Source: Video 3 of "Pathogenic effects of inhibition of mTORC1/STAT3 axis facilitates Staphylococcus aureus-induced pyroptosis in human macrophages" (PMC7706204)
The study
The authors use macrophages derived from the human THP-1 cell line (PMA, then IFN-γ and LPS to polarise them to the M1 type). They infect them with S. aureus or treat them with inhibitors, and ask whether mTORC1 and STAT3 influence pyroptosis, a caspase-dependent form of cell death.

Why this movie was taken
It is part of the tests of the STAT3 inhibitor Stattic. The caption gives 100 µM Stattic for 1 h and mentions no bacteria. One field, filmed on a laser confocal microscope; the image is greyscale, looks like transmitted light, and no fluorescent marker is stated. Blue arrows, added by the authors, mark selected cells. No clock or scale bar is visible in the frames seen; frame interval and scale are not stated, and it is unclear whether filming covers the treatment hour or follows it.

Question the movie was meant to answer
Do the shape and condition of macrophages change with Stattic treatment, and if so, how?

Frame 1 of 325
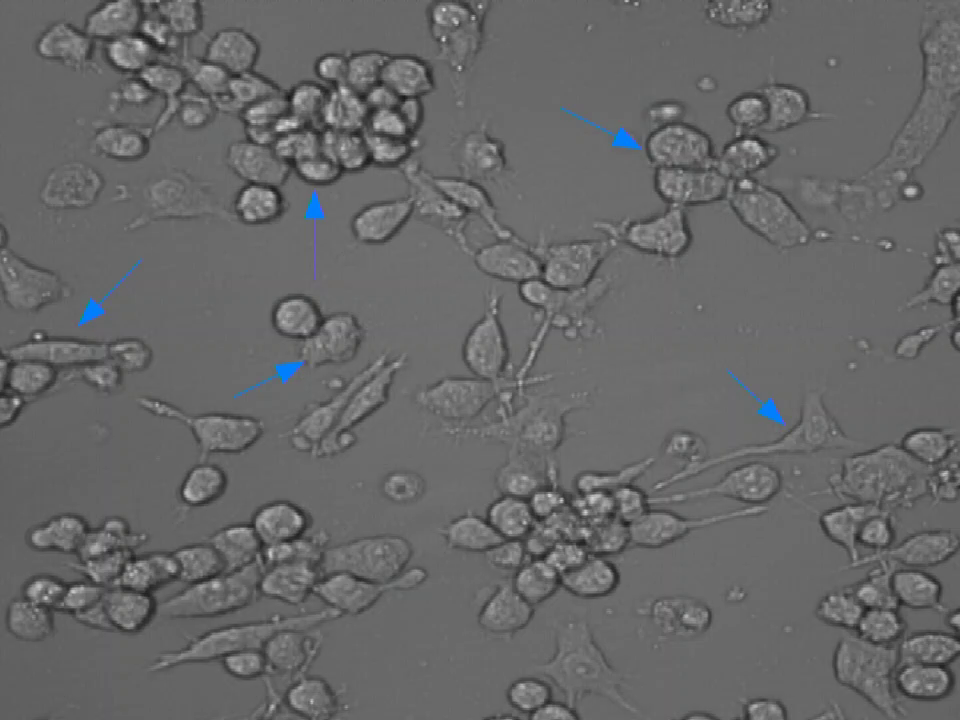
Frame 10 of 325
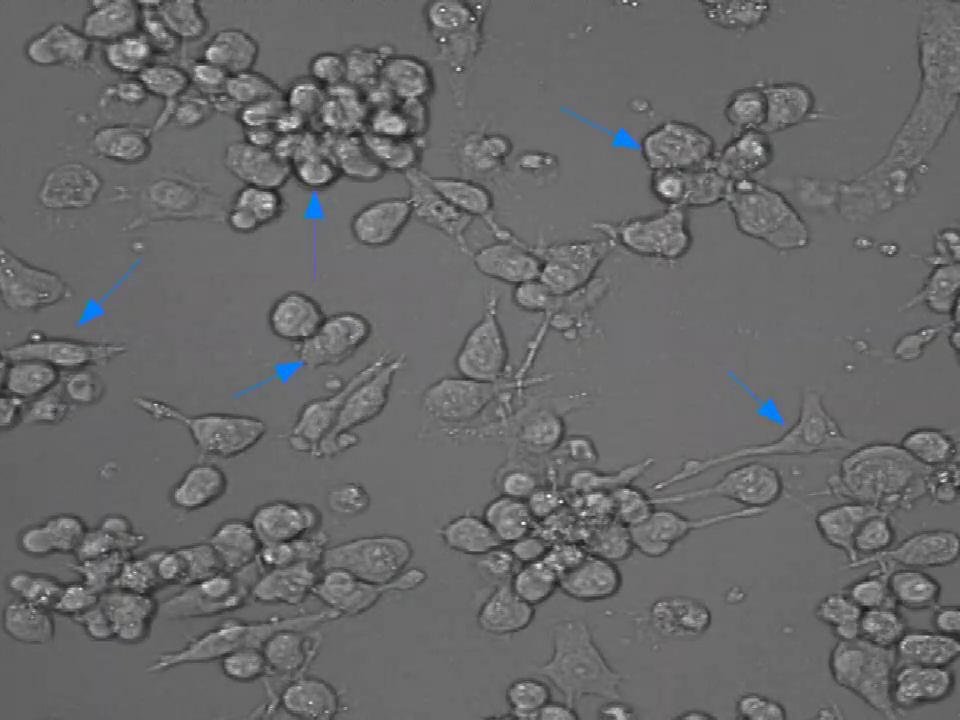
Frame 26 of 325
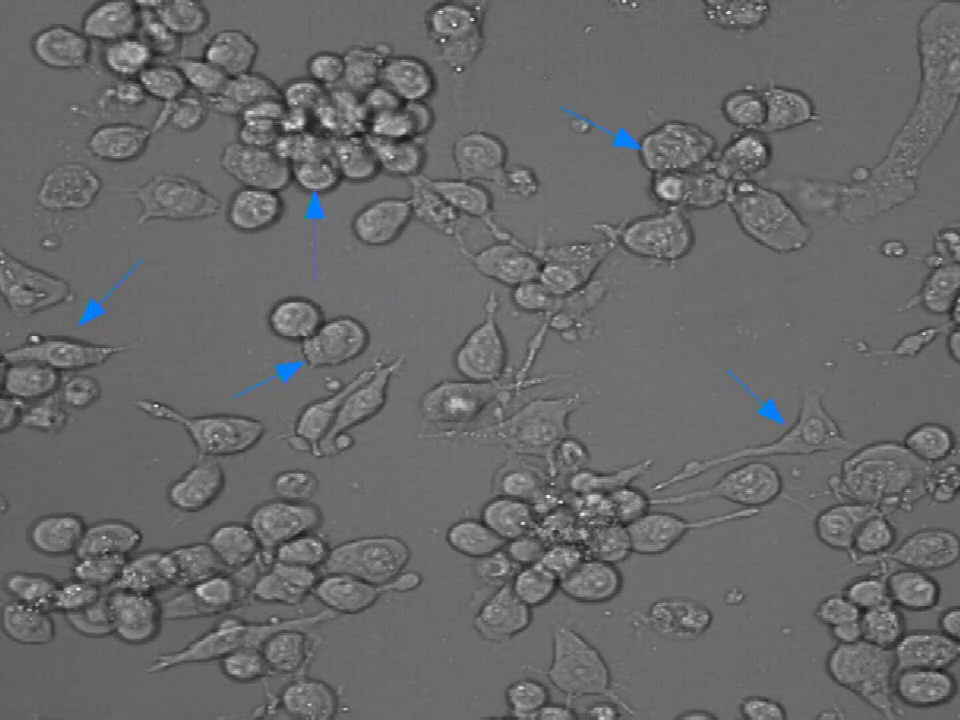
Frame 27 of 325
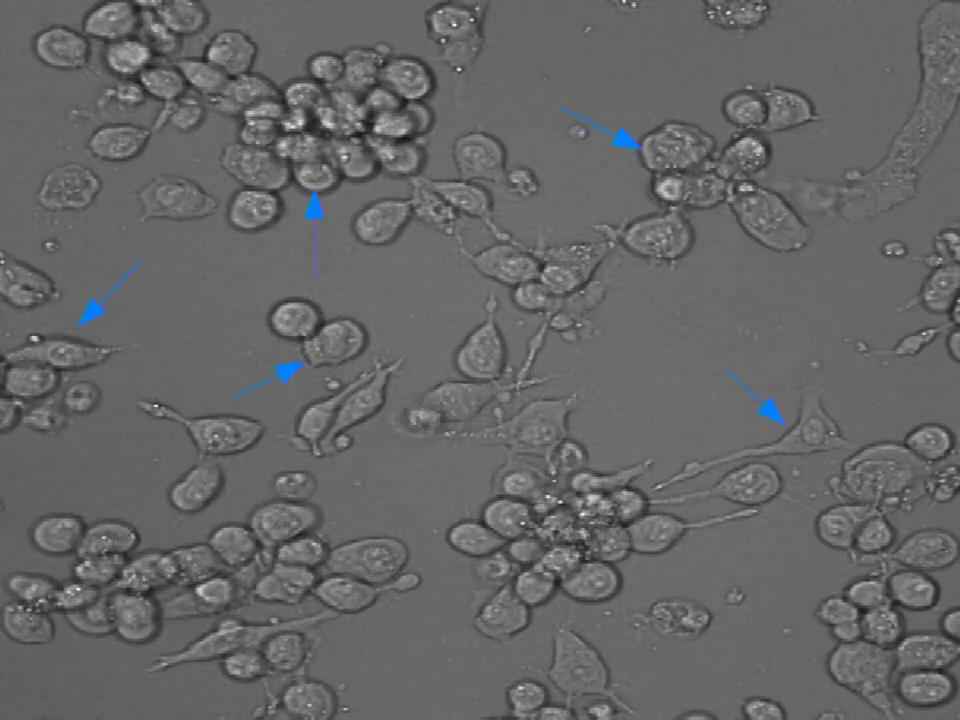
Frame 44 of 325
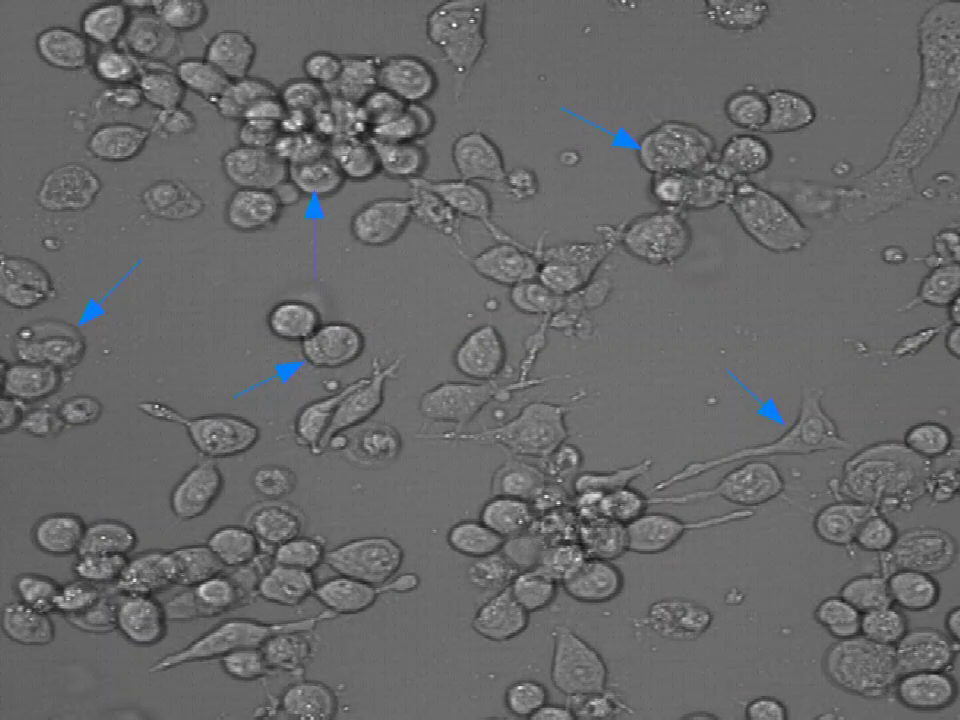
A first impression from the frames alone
Early reversible bleb and late terminal bleb arise at the same pole, opposite the last adhesion site. Seen: at frame 10 the arrowed cell swells at the pole opposite its ragged attached edge, and this lobe is absorbed by frame 26. About 120 frames later (149-158) a new bud starts at about the same pole, while a small residue still marks the old attached edge. This bud grows, divides, fuses and precedes lysis. The tailed cell near the lower central cluster also forms its lobe opposite its tail (about 232-239). Inference: remaining adhesion may polarise the cortex, leaving a weak pole that is repaired once and later fails at the same place. If so, the site of final failure is set early by cell polarity. Caveats: the cell may have rotated, only two cells support the rule, and the compact cell beneath the large upper cluster blebs from different sides at frames 10 and 44-57, so it is not universal.

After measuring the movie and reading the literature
No fixed bulge site found in drug-treated macrophages
One drug-treated macrophage bulged early and again late on the same side, away from its last foothold, but only one of three cells repeated its bulge site and only 4 of 12 cells bulged roughly opposite their foothold, about what chance gives.

The two tests the claim needs both came out against it as a rule. Of three cells with both an early reversible lobe and a late bleb, one reuses its site. Of twelve cells with a readable foothold and a readable first late bleb, four bud in the opposite quarter, where chance gives three.

The cell that prompted the idea is real. Its upper-right rim swells over frames 1-10, from 30 to 38 px, and merges as the cell rounds, by about frames 44-57, later than the reader's frame 26. A new bud appears at frames 146-149, within about 15 degrees of the lobe and 160 degrees from the residue on the glass. Its interior turned only 10-15 degrees over frames 44-149, and a synthetic rotation was recovered correctly. Roll out of plane is untested. The tailed cell also buds opposite its tail, at 169 degrees.

Other cells disagree. The compact cell the reader flagged forms its early lobe at the lower left and, while its granules stay in place, a late bleb at the upper right, 168 degrees away, before it swells and lyses; the bleb's owner is likely but not certain. The arrowed cell's neighbour bumps at the top and later blebs at the left. Cell 8 buds from its own last pointed extension, and cell 4 bulges near its tail before the bulge travels.

The limits are real. Angles were read by eye and unblinded. Three cells have several possible footholds, and scoring all of them in favour of the rule gives six of twelve, p about 0.05; without the two discovery cells it is four of ten, p about 0.2. A tight rule would have been found about nine times in ten, a loose one only about half the time. Only three of the twelve lysed before the film ended, so most late blebs are not shown to be terminal.

What is seen is bleb position in one field. Why a bleb forms where it does is untested: no membrane, actin or adhesion marker was imaged. Chance, a local scar, or a neighbour blocking the left side all remain possible for the arrowed cell.

No other movie opened allowed the test. The paper describes contraction, rounding, bubbles and lysis; the passages and Figs 6 and 7 give no bleb positions. In migrating cells, shape and linker gradients are known to bias bleb sites, and blebs at macrophage lysis are known. Nothing general is left as new.

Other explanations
1) Remaining adhesion polarises the cell and sets the weak pole (first reader). For: 4 of 12 at 150-178 degrees; favourable scoring 6 of 12. Against: primary scoring indistinguishable from random; 2 of 10 outside the discovery cells. Strong rule about 3%; weak bias or subset about 12%.
2) Local scar: a site that lifted early stays weak and fails later. For: arrowed cell. Against: compact cell (168 degrees apart, granules steady) and neighbour (85 degrees); 1 of 3. As a rule about 3%; in the arrowed cell alone it cannot be separated from chance.
3) Rotation or image artefact explains the arrowed cell's match. Against: small in-plane rotation, small drift, no jump at the bud. Roll not excluded. About 5%.
4) Early lobe is uneven rounding-up, not a true bleb: the left side is still spread while the right side frees. Compatible with the main reading; plausible for the arrowed cell, not tested.

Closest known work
Nearest: PMC5532237 (opened, passages): in chemotaxing Dictyostelium, cell geometry predicts bleb sites, with a front-to-back linker gradient added in less resistive settings; it also cites an ezrin-rich uropod-like region with less blebbing in melanoma cells. Same: polarity and shape can bias bleb site. Differs: living migrating cells, no lysis, no comparison of an early and a terminal bleb. PMC6294780 (opened, passages): blebs accompany lysis in pyroptotic and necroptotic macrophages and do not need ROCK or myosin II; pyroptotic cells stay attached until dye entry, necroptotic ones round up first. Same: macrophage blebs at lysis. Differs: no site-versus-adhesion data in the passages read. Seen only in search results: PMC5709380, PMC4328143, PMC7948742. What is left as new: one cell whose early lobe and late bleb share a pole, with two counterexamples; no new rule.

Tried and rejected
In-plane rotation as the cause of the arrowed cell's match: rejected with a synthetic control. Rotation over 149-235: minimum correlation 0.35, not used. Drift, splice or frame jump: rejected. The automatic outline fails on the ragged left edge and at the neighbour, so only right and upper sectors are used. First crops for cells 6 and 12 were mispositioned and redone; a first crop of the compact cell missed it. My earlier statements that rescoring ambiguous cells changes nothing, and that the pair neighbour has no late bleb, were wrong and are replaced. Angles were read by eye, unblinded, about +/-10-15 degrees; cells 6, 11 and 12 have several possible footholds and cell 7's fibre is from frame 30. Not run: avoidance of neighbours, blinded second reading, exhaustive search for early lobes, any cortex or adhesion marker.

